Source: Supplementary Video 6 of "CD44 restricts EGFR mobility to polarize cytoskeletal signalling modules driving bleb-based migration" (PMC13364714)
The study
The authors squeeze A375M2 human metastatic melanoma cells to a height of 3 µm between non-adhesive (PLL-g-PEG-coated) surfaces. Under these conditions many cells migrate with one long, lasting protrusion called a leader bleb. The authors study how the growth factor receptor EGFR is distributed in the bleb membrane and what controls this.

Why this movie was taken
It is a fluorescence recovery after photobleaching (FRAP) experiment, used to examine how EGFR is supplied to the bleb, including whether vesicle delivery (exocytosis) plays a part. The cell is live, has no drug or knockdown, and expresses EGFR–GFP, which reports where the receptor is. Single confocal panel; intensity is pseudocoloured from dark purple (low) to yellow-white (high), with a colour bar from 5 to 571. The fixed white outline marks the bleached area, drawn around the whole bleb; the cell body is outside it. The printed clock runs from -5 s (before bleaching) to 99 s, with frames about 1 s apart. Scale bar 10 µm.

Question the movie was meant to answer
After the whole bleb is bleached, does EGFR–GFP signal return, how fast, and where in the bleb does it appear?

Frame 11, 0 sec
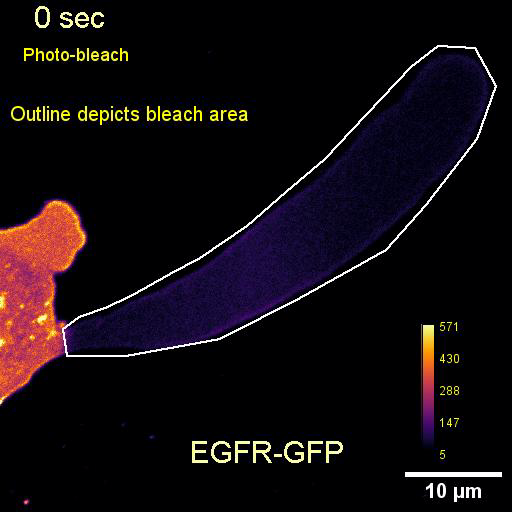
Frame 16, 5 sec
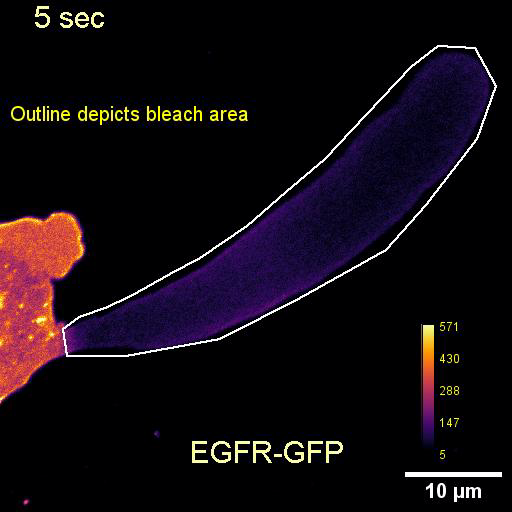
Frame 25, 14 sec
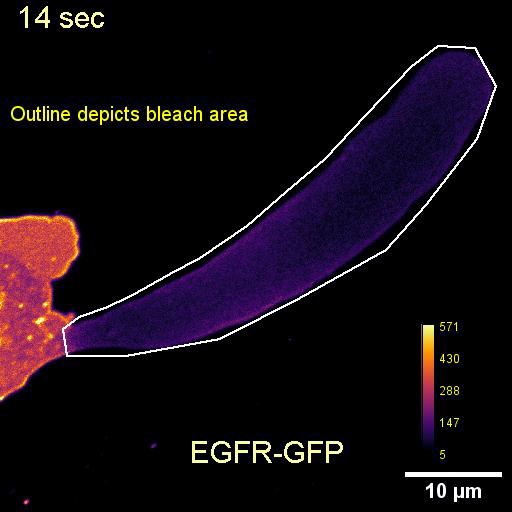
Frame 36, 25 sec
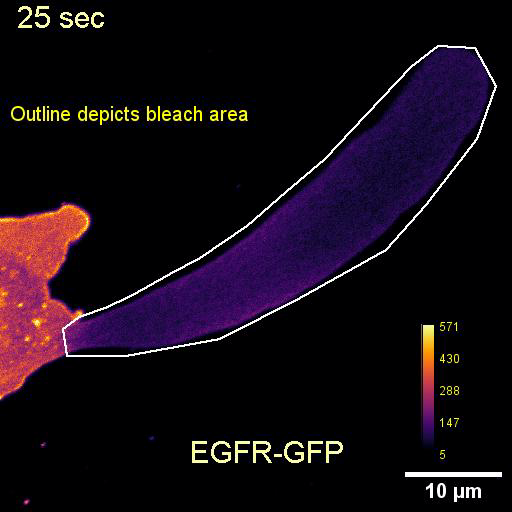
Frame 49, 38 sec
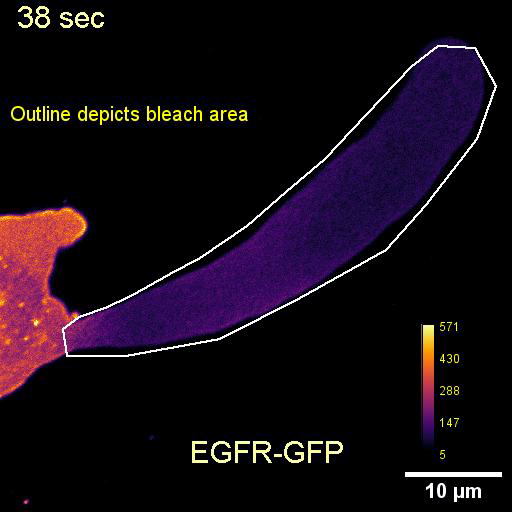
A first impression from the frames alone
The diffuse EGFR-GFP gain looks nearly equal in absolute amount from rear to tip, as if a uniform, volume-like pool were added to the receptor pattern. Seen: after the bleach the front and rear brighten together without an advancing front, and contrast between them falls. The notes give about 10 to 26% of pre-bleach signal at the tip and 13 to 20% in the rear half over the movie, with the rear about twice as dense before bleaching. Inference: in absolute units the two gains are therefore similar, and the extra tip recovery may come only from normalising to a dimmer start. Revived dark-state GFP or EGFR-proportional delivery should copy the old pattern; this does not. A uniform addition would suit soluble GFP-bearing fragments filling a bleb of constant height, or many sparse fusion events independent of the receptor pattern. Against a soluble pool entering from the body: the stretch just beyond the neck stays dim, the margins lead, and no neck-to-tip gradient is resolved in this component. Either way it matters, because normalised FRAP curves could read this component as faster EGFR turnover at the tip.

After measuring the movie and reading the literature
Bleached bleb refills evenly, but from its rim
In one cell whose whole protrusion was bleached, about the same amount of receptor signal returned at the bright rear and the dim tip, but it crept inward from the outline at the speed of a membrane protein, which fits receptor spared by the bleach on unseen membrane better than a soluble pool; that source was not imaged.

The question was whether EGFR-GFP returning to a wholly bleached leader bleb comes back in equal absolute amount from rear to tip, as if a uniform, volume-like pool were added. One cell can be tested; no other movie bleaches a whole bleb, and the hidden membrane was never imaged.

Near-equality is real. The width-averaged gain at 38 s is 33.4 ± 2.5 counts between 6 and 48 µm from the neck, although receptor density varied about twofold. After correcting for acquisition bleaching it is 45.7 ± 3.7, slightly higher at the rear but far from proportional. As a fraction of the original signal, the tip therefore looks faster (14% against 8%, uncorrected).

The volume-like part is wrong. Signal appears first along the outline, including the tip dome, and creeps to the midline over about 40 s. Five seconds after bleaching, mid-bleb, the rim has gained 21.5 counts and the centre 4.1. The lag fits diffusion at 0.2-0.3 µm²/s, within the spread of published EGFR values but about ten times the paper's own base-spot estimate. Soluble GFP would cross in about a second. Revived dark GFP would reappear in the rear centre, which gains under 1% in 5 s. Entry from the body is seen only near the neck.

The source is inferred. Bleb signal rises about 60% in 31 s and levels off. Visible residual signal alone cannot produce this (RMSE 35-39). A finite reservoir in the unseen sheet, exchanging around the rim, fits better than rim insertion, though decaying insertion is not far behind. A reservoir proportional to EGFR with slower diffusion at the rear reproduces near-even gain better than a uniform one; with a single diffusion rate the uniform one wins. I favour incomplete bleaching out of focus, at about 60%.

Several results speak against it. At fixed depth, gain does not depend on distance to the bleach outline. The reservoir must hold 54-63% of the original signal. Early rim gain is not proportional to receptor. One EGFR stripe bleach shows no rim source, though its geometry differs. Rim exocytosis remains possible.

The paper reports very slow recovery without bursts and plots only recovery near the neck, which is probably little affected. Its 10 and 20 s panels resemble much later movie times. In one cell with base and tip spot bleaches, absolute gains differ twofold. The nearest known result is depth-incomplete bleaching as a FRAP error. What remains is a caution: in this movie, recovery away from the neck should not be read as supply from the body or as receptor turnover.

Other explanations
1. Soluble GFP fragments filling the bleb volume: about 3%. For: near-even axial gain. Against: soluble protein would cross 4.7 µm in about 1 s (inference), but the centre lags for tens of seconds; no gradient from the neck.

2. Diffuse EGFR vesicle fusion along the rim: about 15%. For: early rim gain nearly independent of EGFR density; decaying insertion fits only moderately worse (4.0-6.0 against 2.6-4.2). Against: rim excess at 0 s, fading supply, no rim lead in Video 9. Fusion spread over the whole imaged surface is excluded as the main early source by the dark centre.

3. Revival of dark-state GFP: about 3%. Against: rear centre gains 4.4 of 476 counts (0.9%) by 5 s, which bounds it at that time.

4. Entry from the cell body along the membrane: real near the neck (0-2 µm: 57 to 178 counts by 38 s), but its front reaches only about 6-9 µm by 57 s.

5. Focus or display effect: about 6%. Against: body lobe rim ratio flat at 0-8 s. For: that ratio rises at 9-18 s.

6. Uniform mobile EGFR pool over a graded trapped pool: about 5%. Against: Video 11, base regains twice the tip's counts in 1 of 1 cell.

The remainder is unassigned.

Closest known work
Nearest: PMC5910415 (PyFRAP, opened, passages). Same: inhomogeneous bleaching and geometry mislead FRAP, and datasets suggesting incomplete bleaching through depth were excluded. Differs: solutions and embryos, not two membrane sheets joined at a rim. Left as new: only this instance, an apparent even refill of a confined bleb that is really rim-to-centre.

PMC13364714 (source, opened): same experiment; slow neck recovery and no bursts; not the even gain or inward filling.

PMC6650801 (opened, passages): EGFR-eGFP D about 0.11 µm²/s by FCS, 0.067 by stripe FRAP, and it cites 0.38; our 0.2-0.3 lies within this spread but above its own values, and far above the source paper's 0.023 µm²/s from a base spot (Extended Data Fig. 2F).

PMC4169462 (opened, passages): GFP photoswitching as a FRAP artefact.

PMC4479983 (search listing only): FRAP with arbitrary bleach patterns. Six searches found no paper on rim-first refilling of a bleb.

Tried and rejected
Soluble volume filling. Dark-state revival as main source. Neck entry as the distant source. Refill from the visible rim excess alone (no hidden source). Constant rim insertion (the first fit in a check hit its grid edge). Uniform mobile pool (Video 11). A first Video 9 depth analysis was spoiled by the printed box and redone; late CAAX values there are unusable because that bleb leaves the fixed mask.

Measurements against my reading: no ROI-distance effect at fixed depth; early rim gain not proportional to EGFR; body lobe rim ratio rising at 9-18 s; no rim source in Video 9; required reservoir of 54-63%; fitted D about ten times the paper's spot value; uniform reservoir wins if one D is imposed.

